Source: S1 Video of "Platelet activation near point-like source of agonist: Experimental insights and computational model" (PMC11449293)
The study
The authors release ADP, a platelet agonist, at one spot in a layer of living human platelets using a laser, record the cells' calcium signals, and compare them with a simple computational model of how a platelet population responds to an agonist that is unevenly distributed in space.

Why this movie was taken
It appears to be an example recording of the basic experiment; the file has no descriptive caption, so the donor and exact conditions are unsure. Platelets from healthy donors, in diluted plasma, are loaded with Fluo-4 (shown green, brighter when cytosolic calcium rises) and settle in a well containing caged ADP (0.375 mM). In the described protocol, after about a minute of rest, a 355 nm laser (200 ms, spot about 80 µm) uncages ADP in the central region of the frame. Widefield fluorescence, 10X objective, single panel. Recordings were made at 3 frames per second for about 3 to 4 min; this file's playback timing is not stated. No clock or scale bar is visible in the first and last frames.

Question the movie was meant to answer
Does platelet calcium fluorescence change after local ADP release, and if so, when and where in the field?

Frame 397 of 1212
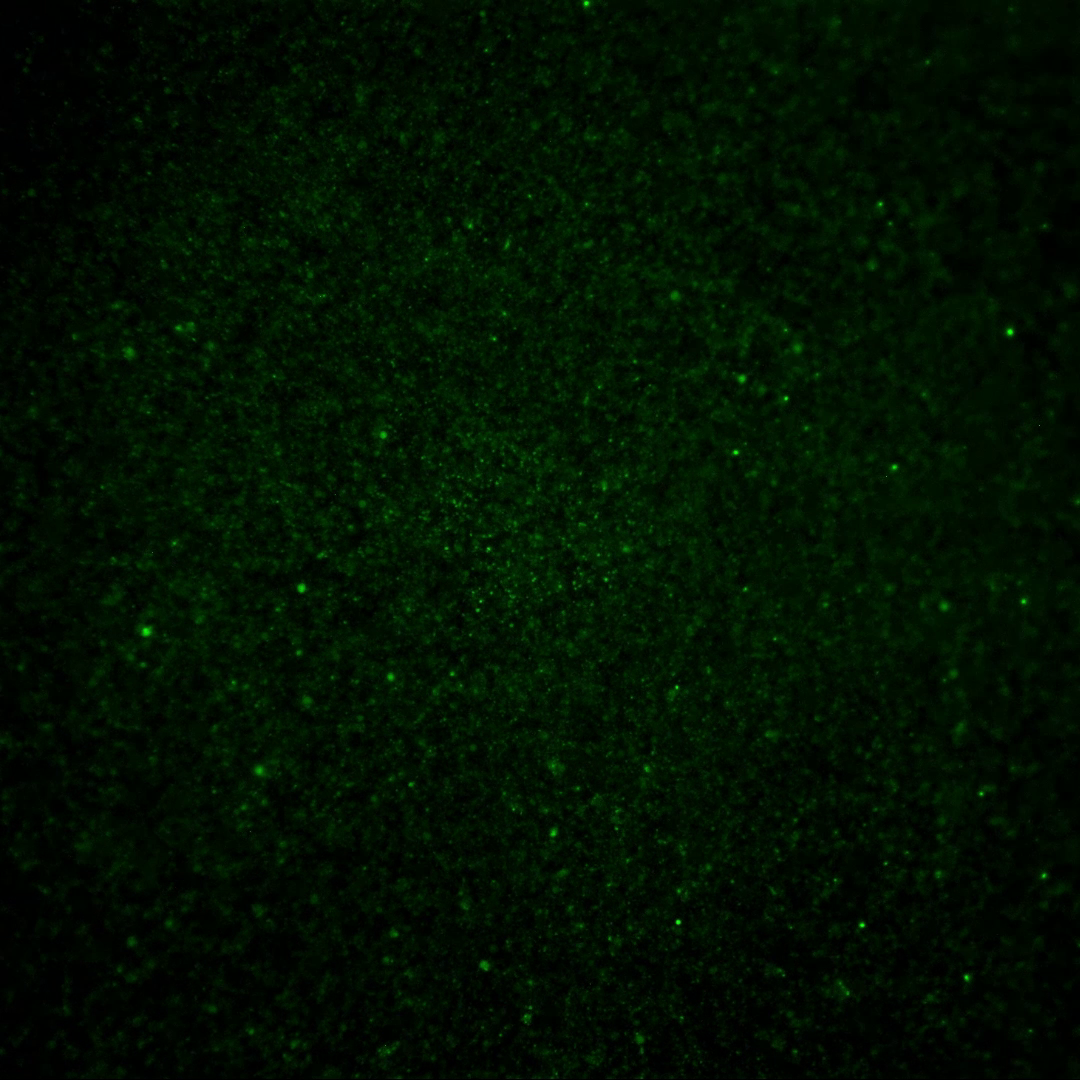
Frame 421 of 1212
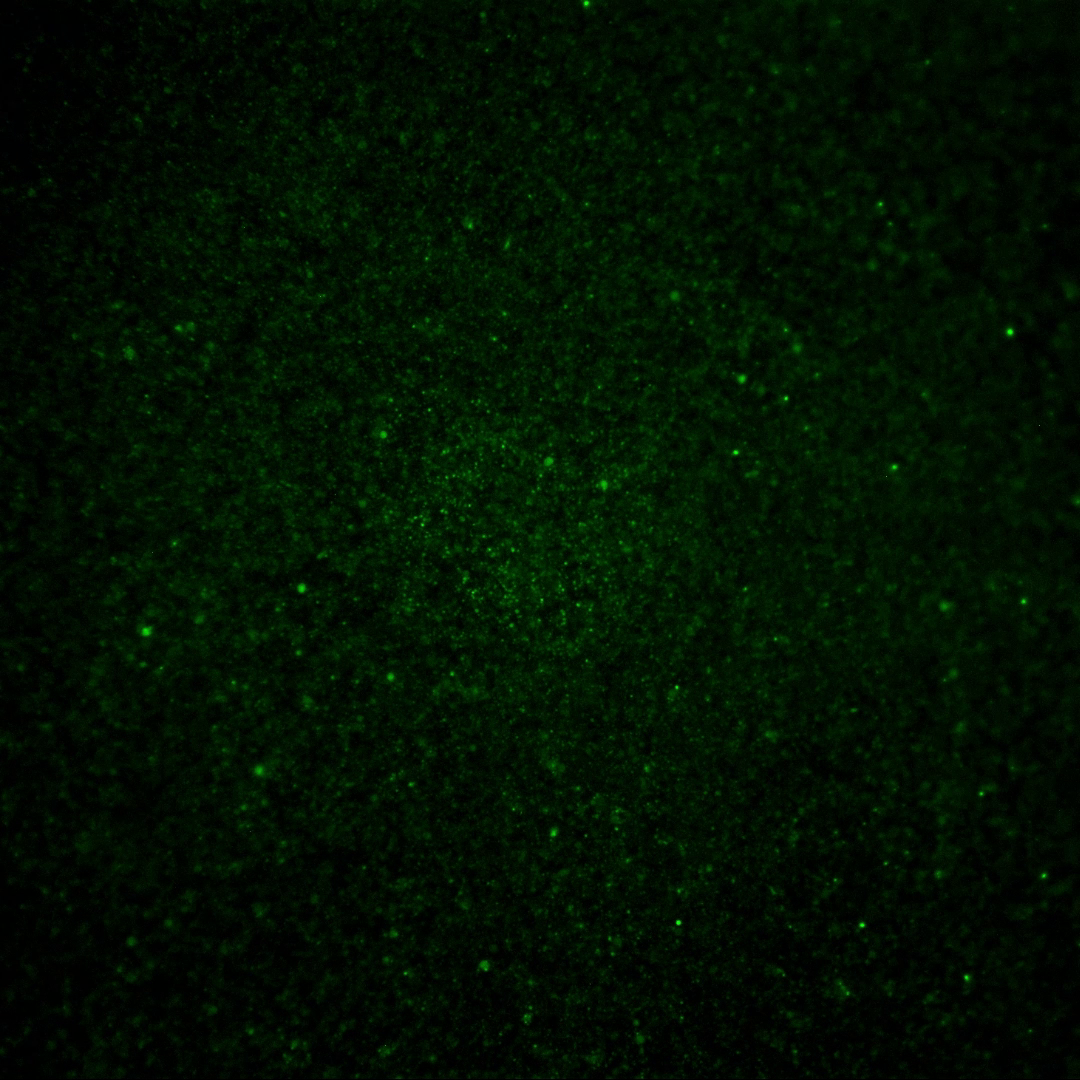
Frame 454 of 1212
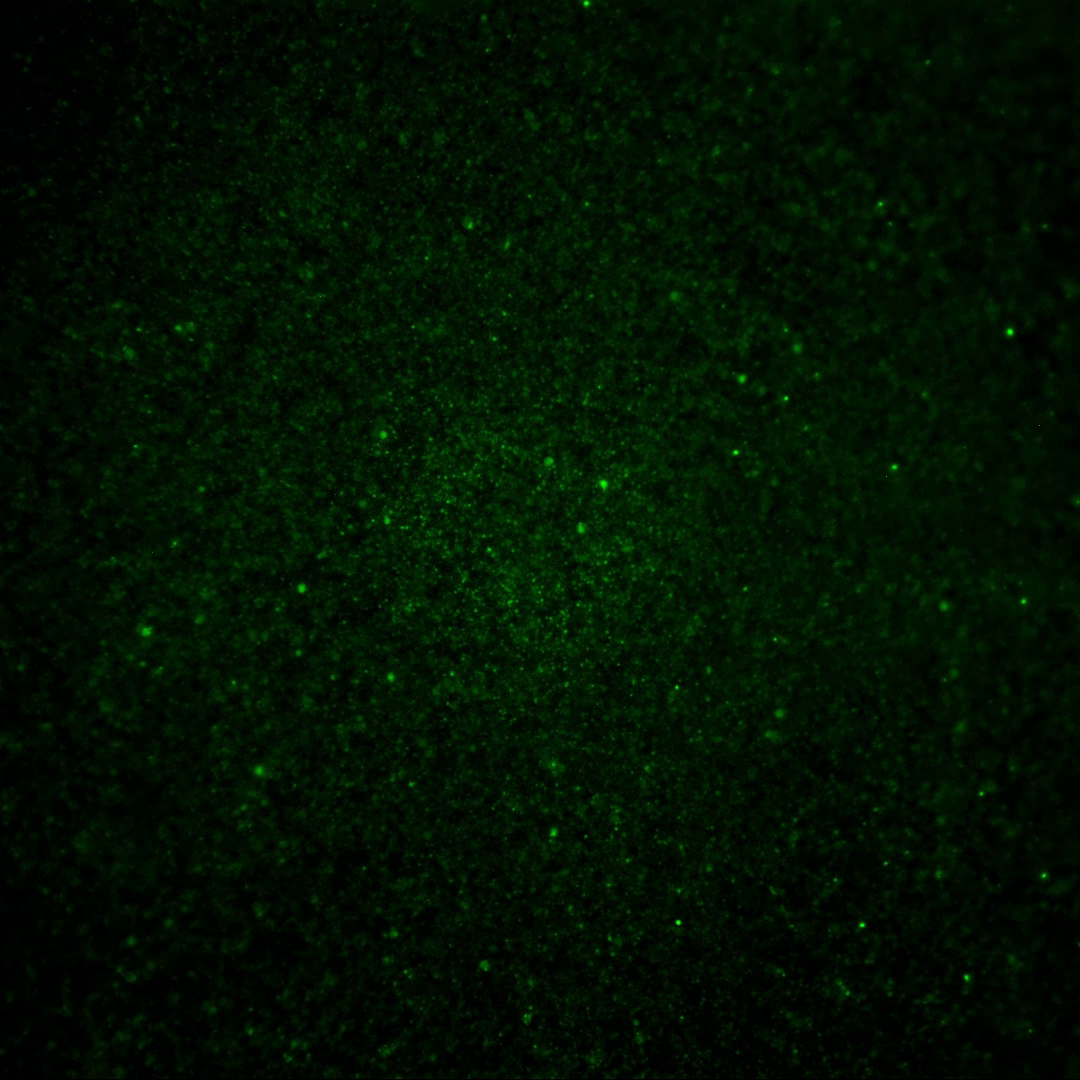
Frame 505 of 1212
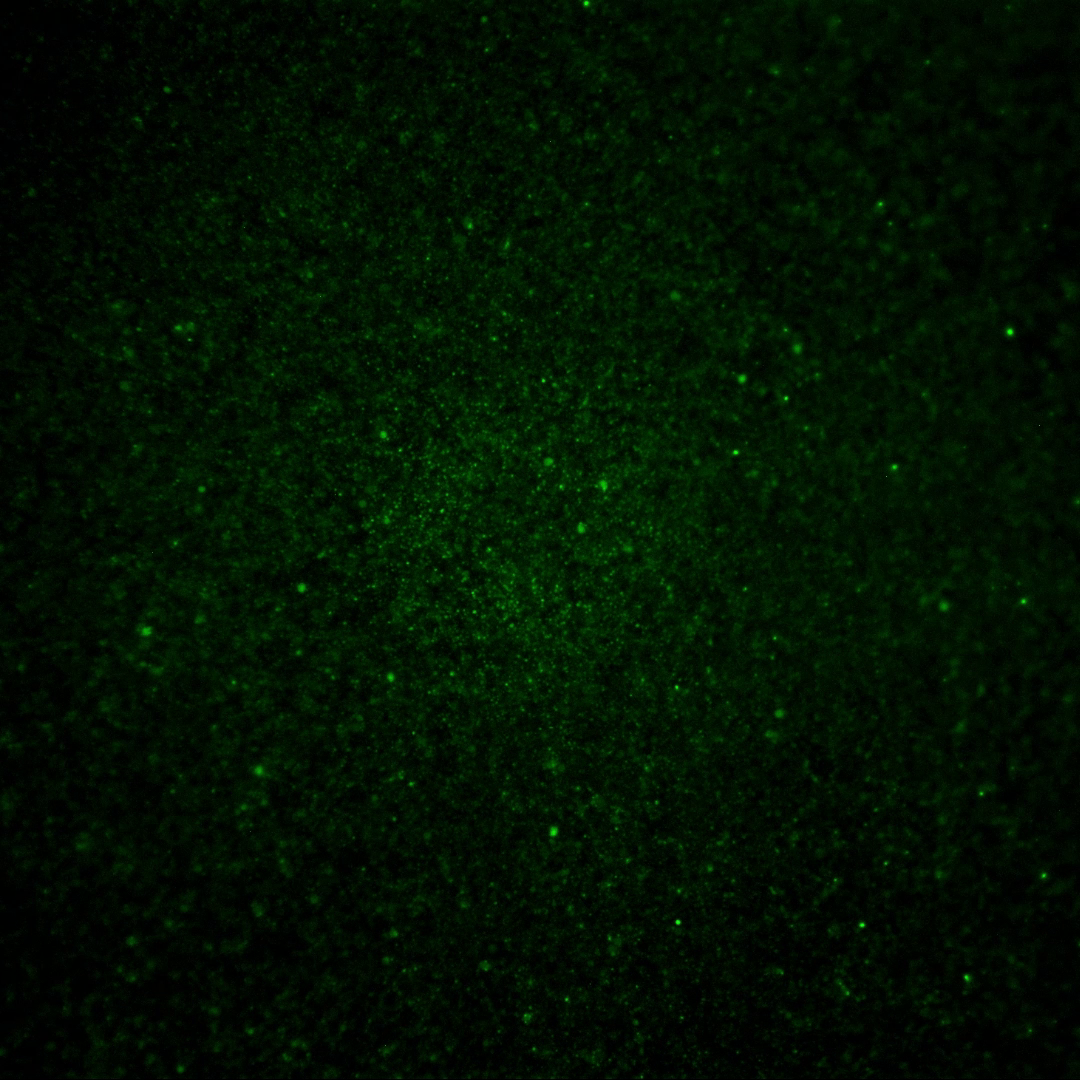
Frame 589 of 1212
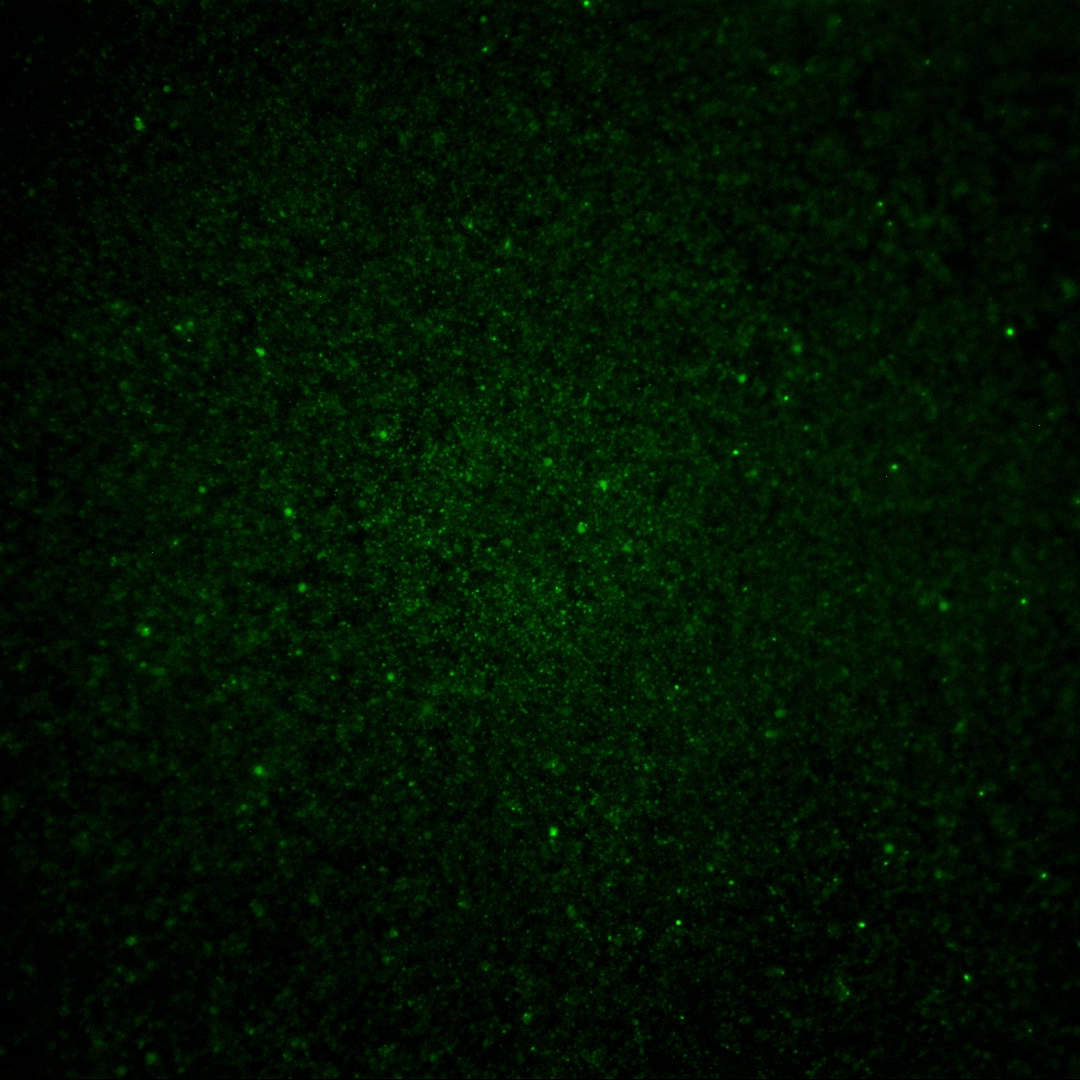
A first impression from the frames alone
The core responds first but peaks lower and declines earlier than its surround. From the frames and notes, core Fluo-4 rises by 379-382, levels off by 454 below the surrounding platelets, and already declines at 505 while the ring is at its highest. More ADP should not give a smaller peak unless something limits it. Established knowledge: P2Y1 desensitizes quickly. Inference: dose-dependent desensitization, store emptying, laser injury, caging by-products or partial dye bleaching could each do this. The image after the flash shows no dark patch, which argues against gross bleaching but not against subtle damage.

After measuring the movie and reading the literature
Platelets under the laser respond first, but weakly
In this one recording, platelets in the spot where a laser frees ADP show their calcium rise first, but on average the rise is about a third smaller than in the ring around them and fades somewhat sooner; whether strong ADP or the ultraviolet flash causes this is untested.

The tests that would identify a cause (laser alone measured in the core, ADP without laser, a second agonist) cannot be run on this file. What follows is one flash in one recording.

The first reader's pattern is present. Platelets at the laser centre brighten first: within 20 px mean fluorescence is 24% above baseline at frame 385, against 6% at 60-80 px. The core then stops at 35-37%, while the 60-80 px ring reaches 58%. Half-decay comes at frames 637-691 in the core and 733-781 outside. The hole's lowest point is about 7 px from the flash centre. Across fixed bright sites, the median rise is 20 grey levels in 48 core sites and 33 in 300 ring sites; the core disc is below 120 of 120 overlapping ring discs.

Several measurements narrow this. Of 64 sites within 45 px, 17 still rise strongly, so the deficit is an average. One of 12 ring sectors has a relative peak as low as the core's. Site-level peak times differ little, and the 20-40 px mean peaks no earlier than the ring; earlier decline is clear mainly in the innermost 20 px and in half-decay.

Density, movement and saturation do not explain it. Resting brightness after the flash is 99% of before, although small bright-spot losses at 25-45 px leave partial bleaching possible.

The cause is open. The hole staying on the laser spot while the response spreads slightly favours a direct ultraviolet effect. But lasting loss of bright spots, which injury might give, is weak at r<25 and absent at 25-45 px, and the hole did not match the flash's shape. The alternative is that a sudden high ADP dose gives one early response and then desensitization or empty stores. I rate the two nearly equal.

The source paper reports only the early nearby response. In its Fig 5 the nearest circle is highest in 3 of 3 donors. With my preferred pixel scale the same circle here is lower than its neighbour; with another possible scale it is the highest, so that conflict depends on an unverified scale. Fig S3 shows, by eye and without comment, a dark centre in a PBS recording; Fig 3 does not clearly do so. The effect may recur but is not universal. If real it matters because the model uses the nearest circle as its template response.

The nearest paper I opened is the source itself; what remains new is the measured core deficit in this recording. Uncaging injury and agonist desensitization are familiar kinds of effect (established knowledge).

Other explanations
1. Dose-dependent limit (P2Y1 desensitization, or early synchronous release emptying stores), about 37%, not separable from the above here. For: core responds within about 2-3 source images, and bright-pixel fraction at r<25 peaks at 384-396 (6.2%) and falls while the ring keeps rising; only the core sees the initial ~15 uM ADP (paper's estimate). Against: the ADP difference is brief; at 25-45 px the bright fraction stays near 4.2-4.3% to frame 640, a plateau rather than early loss; 3 of 3 donors in Fig 5 show the opposite order; the dose curves in the passages I read are Hill-type or saturating.
2. Fluo-4 bleaching, about 7%. Against: F ratio 0.992; punctate SD at r<25 unchanged (7.82 to 7.81). For: right after the flash, punctate SD at 25-45 px drops 9% (5-7% at 45-160), and bright-pixel fraction there drops 2.24% to 1.38% (25% drop at 90-120), about 1.6 pre-flash SD; haze in F0 dilutes any loss. Partial bleaching is not excluded, but too small to explain a one-third deficit alone.
3. Chance patch of weak responders or local differences, about 13%. For: one recording, 48 core sites, one ring sector nearly as weak. Against: hole within 7 px of the laser, below 120 of 120 ring discs, Fig S3 resemblance.
4. Saturation, drift, smoothing, display, about 3%. Against: unsmoothed ring means show it; density and correlation unchanged across the flash.

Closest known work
Nearest is PMC11449293 (source, opened, read in full): same experiment, early nearby response reported; amplitude order opposite in its Fig 5; dark centre in Fig S3 not discussed. Left as new: only the measured core deficit in this one recording.
PMC4344206 (opened, keyword passages): bulk platelet calcium with Hill dose curves including ADP; lists desensitization as a mechanism to model; no space, no UV.
PMC9505593 (opened, keyword passages): ADP dose and temperature in bulk; shape-change velocity saturates with dose; no inverted dose response in passages read.
PMC4725951 (opened, keyword passages): P2Y1 calcium response declines over 30-120 min in washed platelets, not in plasma; far slower than here.
PMC3815158 (UVC-irradiated platelets) and PMC11527272 (P2Y1/P2Y12 model) were seen only as abstracts. No report of a weakened core at a platelet uncaging spot was found; the search covers open-access titles and abstracts only.

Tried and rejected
Not sufficient as explanations: gross bleaching, lower spot density, movement or focus change, saturation, repeated frames. Shape-matching hole to flash: no association, uninformative. Core 'peak at 382': flash leakage. Late core pattern loss (correlation 0.50 at r<25 against about 0.6; but 0.69 at 25-45) not relied on. My earlier use of the late puncta drop as support for injury is withdrawn as main evidence: about 1.3 pre-flash SD, absent at 25-45 px. Absolute time not claimed: 1 s per source image puts the flash at ~61 s, as in the text; 3 fps puts it at ~20 s.

